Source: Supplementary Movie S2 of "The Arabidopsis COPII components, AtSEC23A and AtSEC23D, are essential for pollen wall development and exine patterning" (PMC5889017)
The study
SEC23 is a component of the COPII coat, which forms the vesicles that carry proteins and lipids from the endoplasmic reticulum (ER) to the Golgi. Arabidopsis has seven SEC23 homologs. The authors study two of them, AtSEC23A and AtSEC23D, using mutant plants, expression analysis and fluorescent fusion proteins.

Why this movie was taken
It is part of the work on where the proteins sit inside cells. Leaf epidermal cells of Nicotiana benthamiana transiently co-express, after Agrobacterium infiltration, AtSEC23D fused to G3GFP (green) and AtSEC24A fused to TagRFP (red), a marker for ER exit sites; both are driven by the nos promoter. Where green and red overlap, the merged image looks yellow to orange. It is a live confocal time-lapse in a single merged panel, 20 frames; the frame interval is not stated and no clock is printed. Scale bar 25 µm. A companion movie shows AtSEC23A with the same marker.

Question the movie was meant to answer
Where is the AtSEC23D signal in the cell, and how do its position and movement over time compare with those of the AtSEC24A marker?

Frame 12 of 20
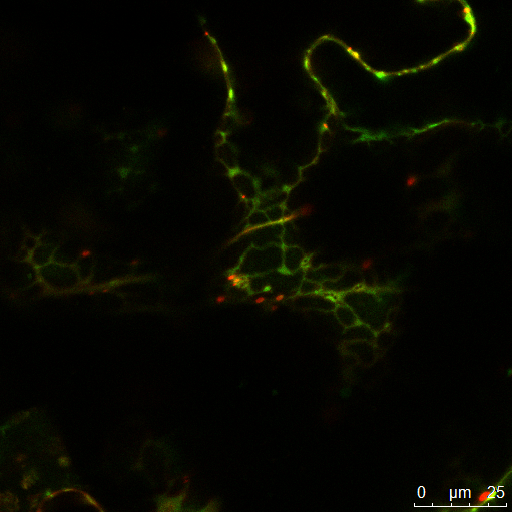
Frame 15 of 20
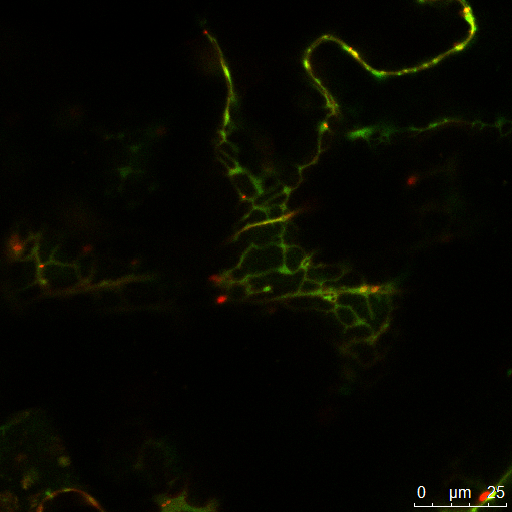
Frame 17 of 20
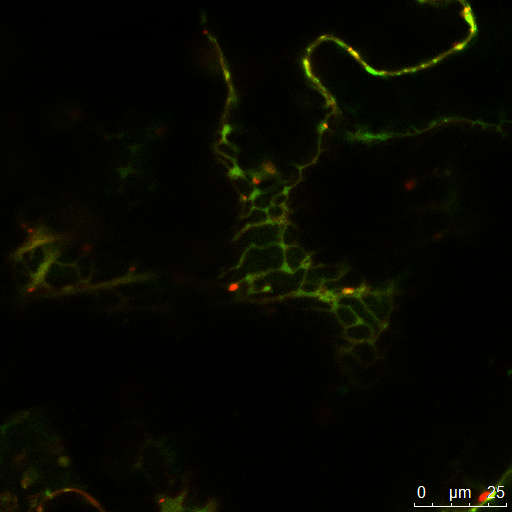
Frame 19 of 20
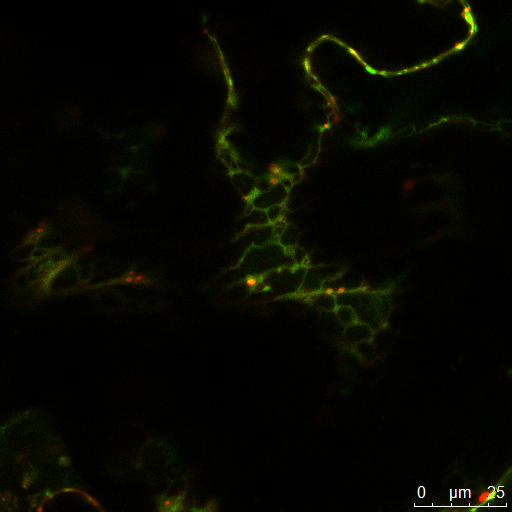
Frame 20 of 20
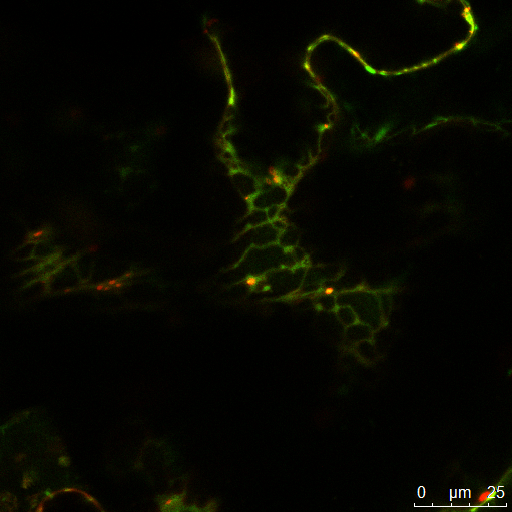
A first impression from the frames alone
SEC23D label on SEC24A bodies depends on location: lost on leaving the network, gained on entering. Seen: the body leaving the broad strand becomes nearly SEC24A-only (frames 11-13). A body that was nearly SEC24A-only joins the same strand and then carries a SEC23D peak that moves with it (14-20). The left-edge body is almost SEC24A-only at frame 17 and clearly dual at 19-20, and an upper-neck body follows (18-20). Known: SEC23 and SEC24 enter the COPII coat as a dimer, so a SEC24A body with little SEC23D is unexpected unless it uses an untagged SEC23 paralog. Inference: SEC23D may load where a body touches ER, or an ER sleeve may be picked up and shed. The reversal in several bodies argues against fixed SEC23D-positive and SEC23D-negative classes.

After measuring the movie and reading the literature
SEC23D signal on moving SEC24A bodies changes
In one plant cell movie, four tracked bodies carrying the coat protein SEC24A show more of its partner SEC23D inside the cell's outer ER network than outside it, but the movie cannot tell whether the partner joins and leaves or whether the bodies only pass through SEC23D-rich ER and cytoplasm.

What cannot be tested comes first: with no ER or Golgi marker, no free-GFP control and no z-stack, this movie cannot show why SEC23D signal on a body changes.

What is seen: the paper says SEC23D and SEC24A move as one unit. In this one cell, 4 of 4 tracked crossings of the network boundary change colour in the direction the first reader gave. A body leaving the broad strand falls from a green-to-red ratio of 0.24 to 0.04 over frames 12-13, about five-fold, while its red image in frame 12 keeps its brightness and width. A left-cluster body falls on moving out, with uncertain identity. A body joining the strand rises from about 0.15 to 0.3-0.7, and its green peak rides with it for about 12 µm. A left-edge body rises from 0.05 to 0.42. A stationary outside body stays at 0.04-0.08 in 10 of 10 frames.

The stronger claim, that label is gained by the body itself, holds in only 1 of 4. For the leaving body and the left-edge body the green is mostly wider than the red, as a surrounding patch would be. Only the joining body, at frames 17, 18 and 20, has a centred green peak no wider than red. Even its jump at frame 15 falls on a patch already bright in frame 14. Location is not a strict rule either: a body inside the neck stays at 0.19-0.29 for seven frames and reaches 0.50 as a green patch meets it. In the network, 20 of 63 compact green peaks have no strong red body.

The SEC23A movie repeats the pattern in the one traverse measured, but there the junction was bright before the body came: overlay, and not special to SEC23D. Optics contribute, since green fades faster than red at cell edges and along a diving strand. That strand loses about two-fold, less than the departing body.

I favour ER and cytoplasm around or over the bodies (about 55%), then real joining and leaving (20%) and optics alone (20%). The first reader's own ER-sleeve alternative fits; SEC23D loading is neither shown nor excluded.

Figures 7, S6 and S7 show unequal red and green in places but no change over time. The nearest opened paper, PMC7322076, shows ER exit sites held by Golgi stacks in ER cavities; what is left as new is the changing ratio on a body, with its cause open. Unsaturated z-stacks with ER, Golgi and free-GFP controls would decide.

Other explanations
1. True joining and leaving of SEC23D on the body, about 20%. For: C at 17-20; A's 5-fold fall at steady red. Against: wide green at A and D, frame-15 gain on a pre-existing patch, S1 overlay, low body inside the network.
2. Optics only (red section thicker or deeper), about 20%. For: diffuse G/R falls at cell edges in both movies (S1 about 2.2 to 0.8); a diving strand turns orange and blurs; some red-only bodies are blurred. Against: along that strand G/R falls only about 2-fold while red dims several-fold and width doubles (0.2 only where a blurred red object sits), whereas A falls about 5-fold with sharp red. Extended strands are an imperfect control for compact bodies.
3. Fixed classes or swapped identity, about 5%. B is always low; A-to-D identity is not secure. Against: continuous change in C.
4. Bleed-through, bleaching, channel lag: unlikely; red-dominant and green-dominant spots coexist and doublets match in both channels.

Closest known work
Nearest opened: PMC7322076: ERESs are captured and released by Golgi stacks; Golgi-associated ERESs sit in ER cavities and stay with the stack during streaming, seen with SEC24A and SEC13A. Same: mobile SEC24A bodies nested in ER. Left as new: the SEC23-to-SEC24 ratio on one body changing with position, cause untested.
PMC9585722 (opened): Sec24 and other ERES markers label a pre-cis-Golgi compartment with tubes to ER in tobacco leaf; no SEC23 comparison seen in the passages read.
Abstracts only: PMC6517409 (COPII layers in separate ERES domains, mammalian), PMC9429938 (obligate SEC23/SEC24 pairs, trypanosomes), PMC3934973 (yeast complementation with Arabidopsis COPII).
My 10 searches of this collection found no report of it; that is not proof of absence.

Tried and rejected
A sweep of every red maximum mixed bodies with strands and cell-edge cytoplasm and gave no useful correlation in S2 (0.07); tracked bodies were used instead. That choice of tracks is mine, and rho 0.71 applies only to them. The diagonal strand was first measured at wrong coordinates and redone. A search box for the green-only spot missed it (box at y 292-310); its values come from the peak list in the same call. S1 frame 6 as loading: rejected, junction already bright. My first draft called A's fall ten-fold; errors support about five-fold. Depth mismatch alone was my leading idea until the diving strand gave two-fold.

